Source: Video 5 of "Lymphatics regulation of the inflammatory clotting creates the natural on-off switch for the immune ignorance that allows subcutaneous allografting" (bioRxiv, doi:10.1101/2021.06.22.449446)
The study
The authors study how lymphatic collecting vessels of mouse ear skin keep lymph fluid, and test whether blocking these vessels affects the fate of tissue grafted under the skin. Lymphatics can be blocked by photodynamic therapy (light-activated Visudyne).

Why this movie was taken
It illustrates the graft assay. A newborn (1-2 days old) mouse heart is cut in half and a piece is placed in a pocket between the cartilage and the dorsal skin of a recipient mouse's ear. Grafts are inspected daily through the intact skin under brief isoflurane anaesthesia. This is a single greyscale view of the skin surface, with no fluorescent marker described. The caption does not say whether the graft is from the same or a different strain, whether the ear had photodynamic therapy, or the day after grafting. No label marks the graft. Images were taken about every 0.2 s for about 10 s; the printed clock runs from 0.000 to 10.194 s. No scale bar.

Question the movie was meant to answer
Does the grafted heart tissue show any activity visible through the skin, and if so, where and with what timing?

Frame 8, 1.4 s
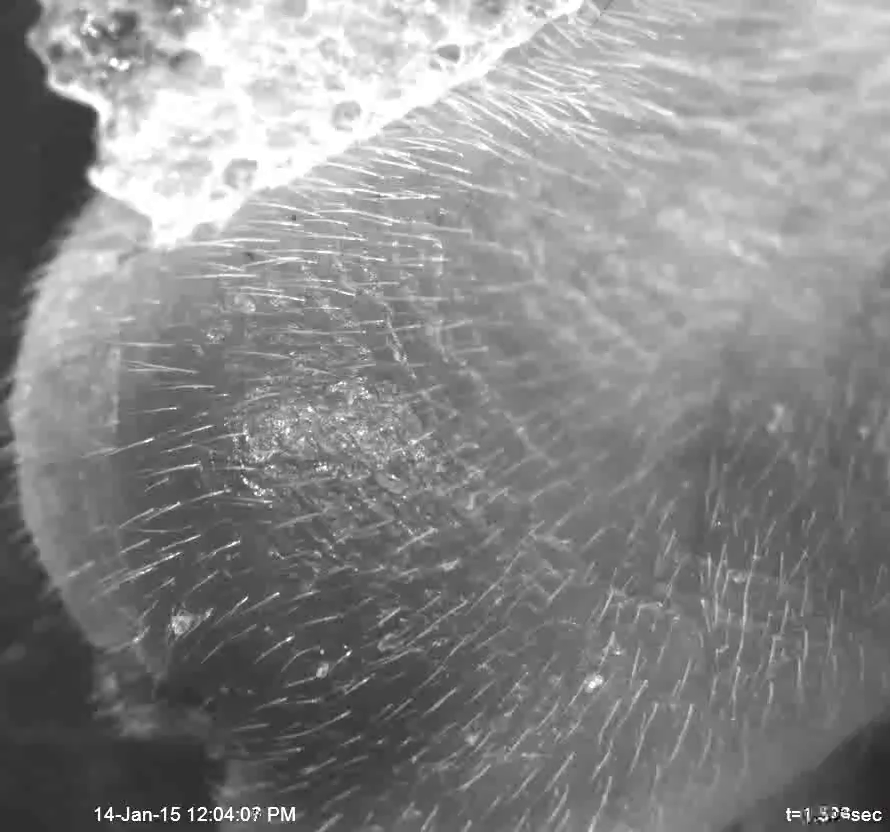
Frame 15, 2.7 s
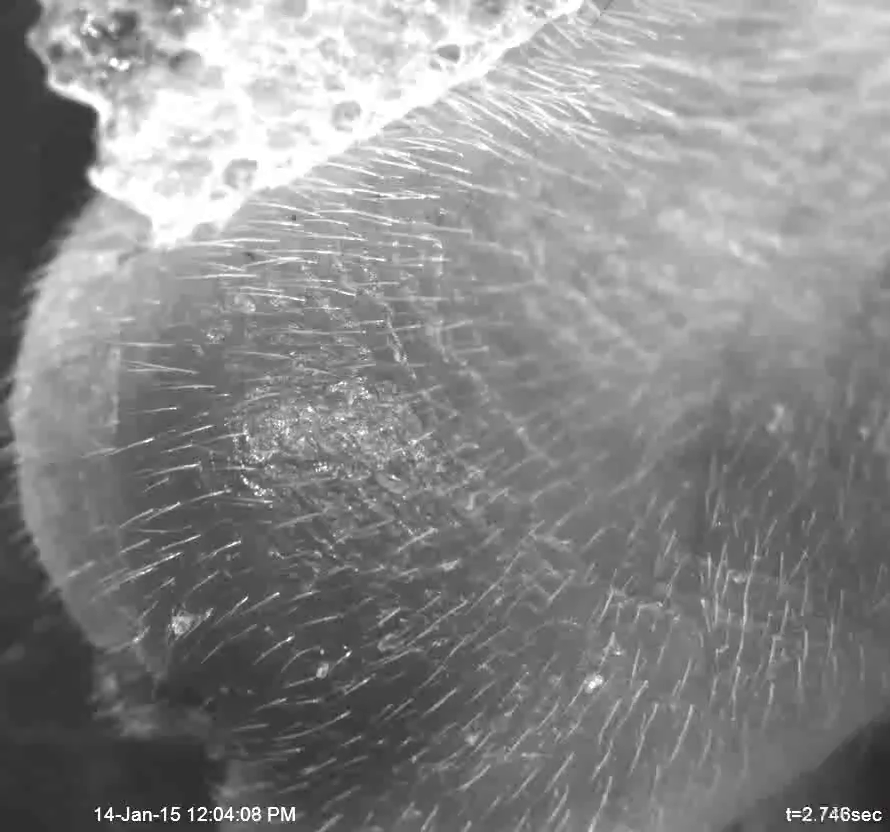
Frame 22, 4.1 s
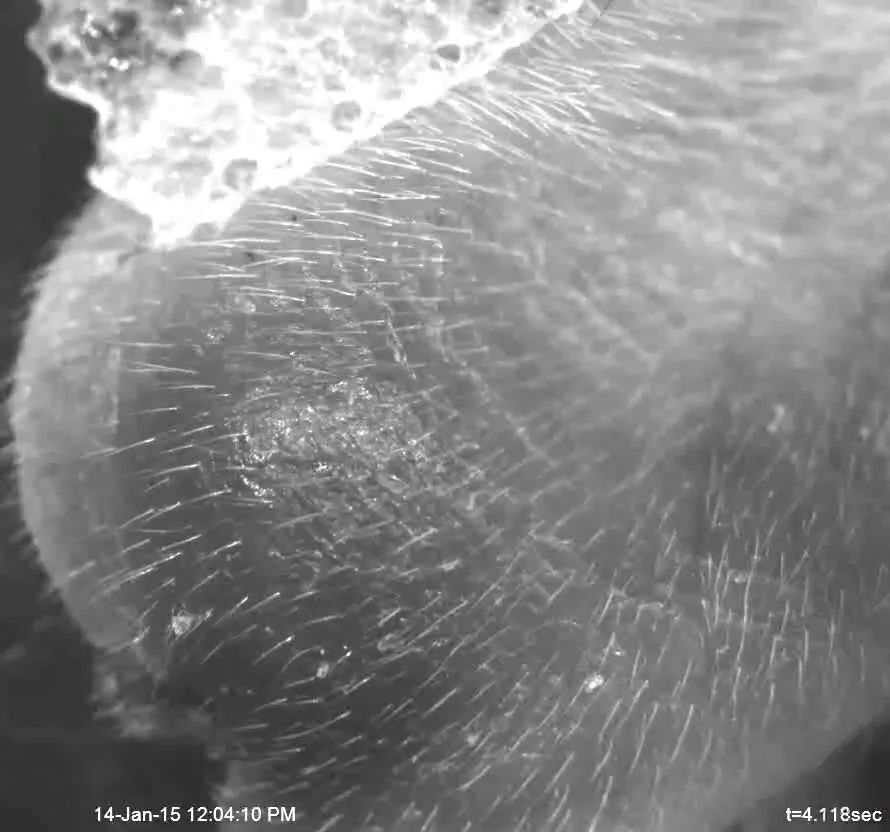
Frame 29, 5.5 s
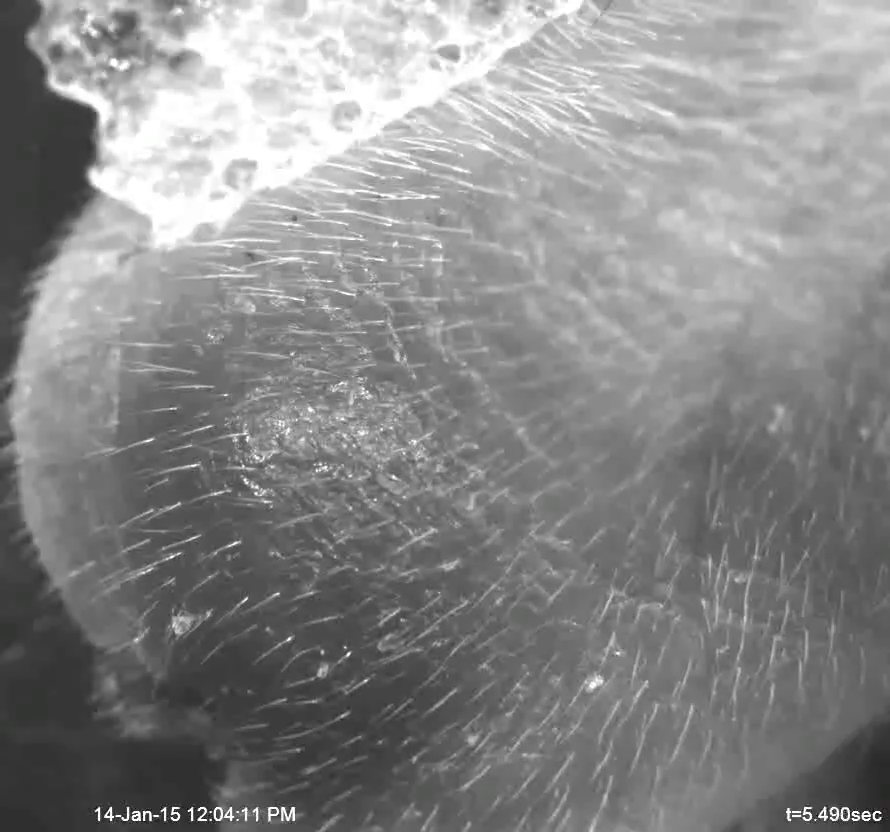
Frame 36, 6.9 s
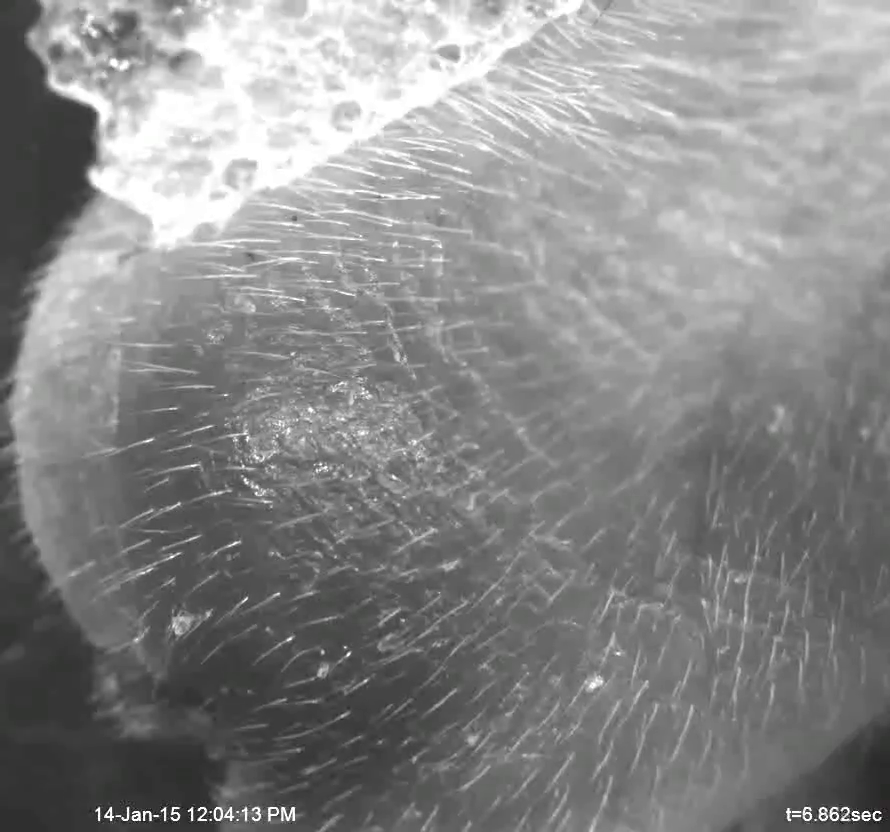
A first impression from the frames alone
A patch of ear skin is pinched together rhythmically, as a living heart graft beneath it would do. The notes record nine brief, reversible twitches (about 0.8, 2.0, 2.9, 4.1, 5.1, 6.3, 7.3, 8.4 and 9.4 s). In the clearer ones the patch and neighbouring hairs move toward each other, while the ear base and margin make no matching jump. Convergence of opposite sides points to shortening under the dermis rather than transport of the whole ear. Heart muscle can beat without nerves, so surviving, coupled cardiomyocytes are the simplest source. The movement is at most about a fifth of a hair's width and is not evident by eye in the contact sheets, so it needs independent measurement.

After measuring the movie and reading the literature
Heart graft beats visibly under ear skin
In one ten-second movie, a small area of mouse ear skin over a reported newborn heart graft is drawn inward and slightly twisted nine times, about once every 1.08 seconds, which fits the authors' own caption that the graft is beating.

What cannot be tested comes first. The movie has no host ECG, breathing record, sham ear or graft marker, and none of the four other movies shows a graft. The motion is therefore measured; its cause is inferred, with help from the authors' caption.

The twitching itself is real. After slow drift is removed, the scaly patch and the hairs toward the ear margin move relative to each other once every 1.08 s, about 56 times a minute, by two methods. Blind peak picking recovered eight of the nine listed twitches by one method and seven by the other. Motion is about 0.1-0.2 px per region and lasts roughly one frame.

The rhythm is confined to three spots: the patch, the margin hairs and an area lower on the ear. In nine of nine events the area as a whole converges, and it also rotates counter-clockwise. This held in smaller and larger windows, in a separate block-tracking method, and when the beat phase was chosen in the first half of the movie and tested in the second. Four control windows elsewhere on the ear showed neither. The first reader's 'pinch' is thus right but incomplete. Hairs stand above the skin, so bending could tilt them; shortening beneath is not directly seen.

Some results are weaker. The lower area barely moved in three of nine events, and the skin between the areas hardly moved. Brightness was rhythmic only in the patch. The ear base is a noisy control: an artificial 0.2 px beat was recovered there far less cleanly than elsewhere.

The best explanation is a beating heart graft, at about 95%. The main rival is host breathing: 56 per minute lies between rates used elsewhere for deep and light isoflurane anaesthesia in mice, so rate alone proves nothing. Local, opposed motion argues against it. A host pulse, or a faster graft, could appear as 0.93 Hz at five frames a second; the narrow transient makes this unlikely.

None of this is a discovery. The caption already says the movie shows regular contraction of cardiac muscle, Methods describe daily heartbeat checks, and Figure 10 scores survival by contraction. The ear model is credited to a 1963 paper that I could not open. What I did not find in print is a rate, amplitude or displacement map. These are modest additions from one compressed clip of one animal; faster film with a host ECG and a sham ear would be needed to go further.

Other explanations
1. Host breathing, about 3%. For: 56/min lies between breathing rates set elsewhere for deep (40-45/min) and light (80-90/min) isoflurane anaesthesia in mice (PMC10769950); the base is a noisy control. Against: breathing should carry the ear together, but motion is local and opposed, and four control windows show no convergence. Not directly tested: no breathing trace.
2. Host pulse aliased by 5.1 frames/s, about 1%. For: true rates near 4.2 or 6.0 Hz would appear at 0.93 Hz (arithmetic). Against: the transient would then last only some 30-45 ms (inference), and a pulse would not be expected to draw three areas inward.
3. The graft beating faster and aliased, about 1%. Same argument; faster film would decide.
4. Compression or drift artefact, under 1%. Slow drift was removed; the pattern is confined to one area, repeats in both halves and is found by two estimators. A two-frame alternation in upper hairs (2.5 Hz) may be such an artefact and was not used.

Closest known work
Nearest paper opened: the source preprint 10.1101/2021.06.22.449446 (opened), same movie and same claim; left as new are only a rate, amplitudes and a displacement map. Fulmer et al. 1963, 'Transplantation of cardiac tissue into the mouse ear', cited there as the model: not opened, not found in the open collection; by title the same assay. PMC10769950 (opened at passages): isoflurane breathing rates in mice, used for the rival only. PMC5968092 (abstract opening only): islets in the mouse ear, same site, no beating tissue. PMC6224482 (abstract opening only): motion tracking of contracting hearts, similar measurement, different setting.

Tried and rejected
Whole-frame difference did not isolate beats. Brightness: rhythmic in the patch only, not a general beat signal (an earlier attempt failed). Ear base: no 0.93 Hz periodicity (R2 0.03-0.11), mainly slow motion near 0.2-0.5 Hz. The 2.5 Hz alternation in upper hairs sits at the sampling limit and was not used. Beat-to-beat strength varies but compression and 5 frames/s make it unreadable; propagation was not attempted for the same reason. Eight literature searches on ear and cardiac grafts, lymphatic PDT and graft motion found no closer open paper than the preprint.

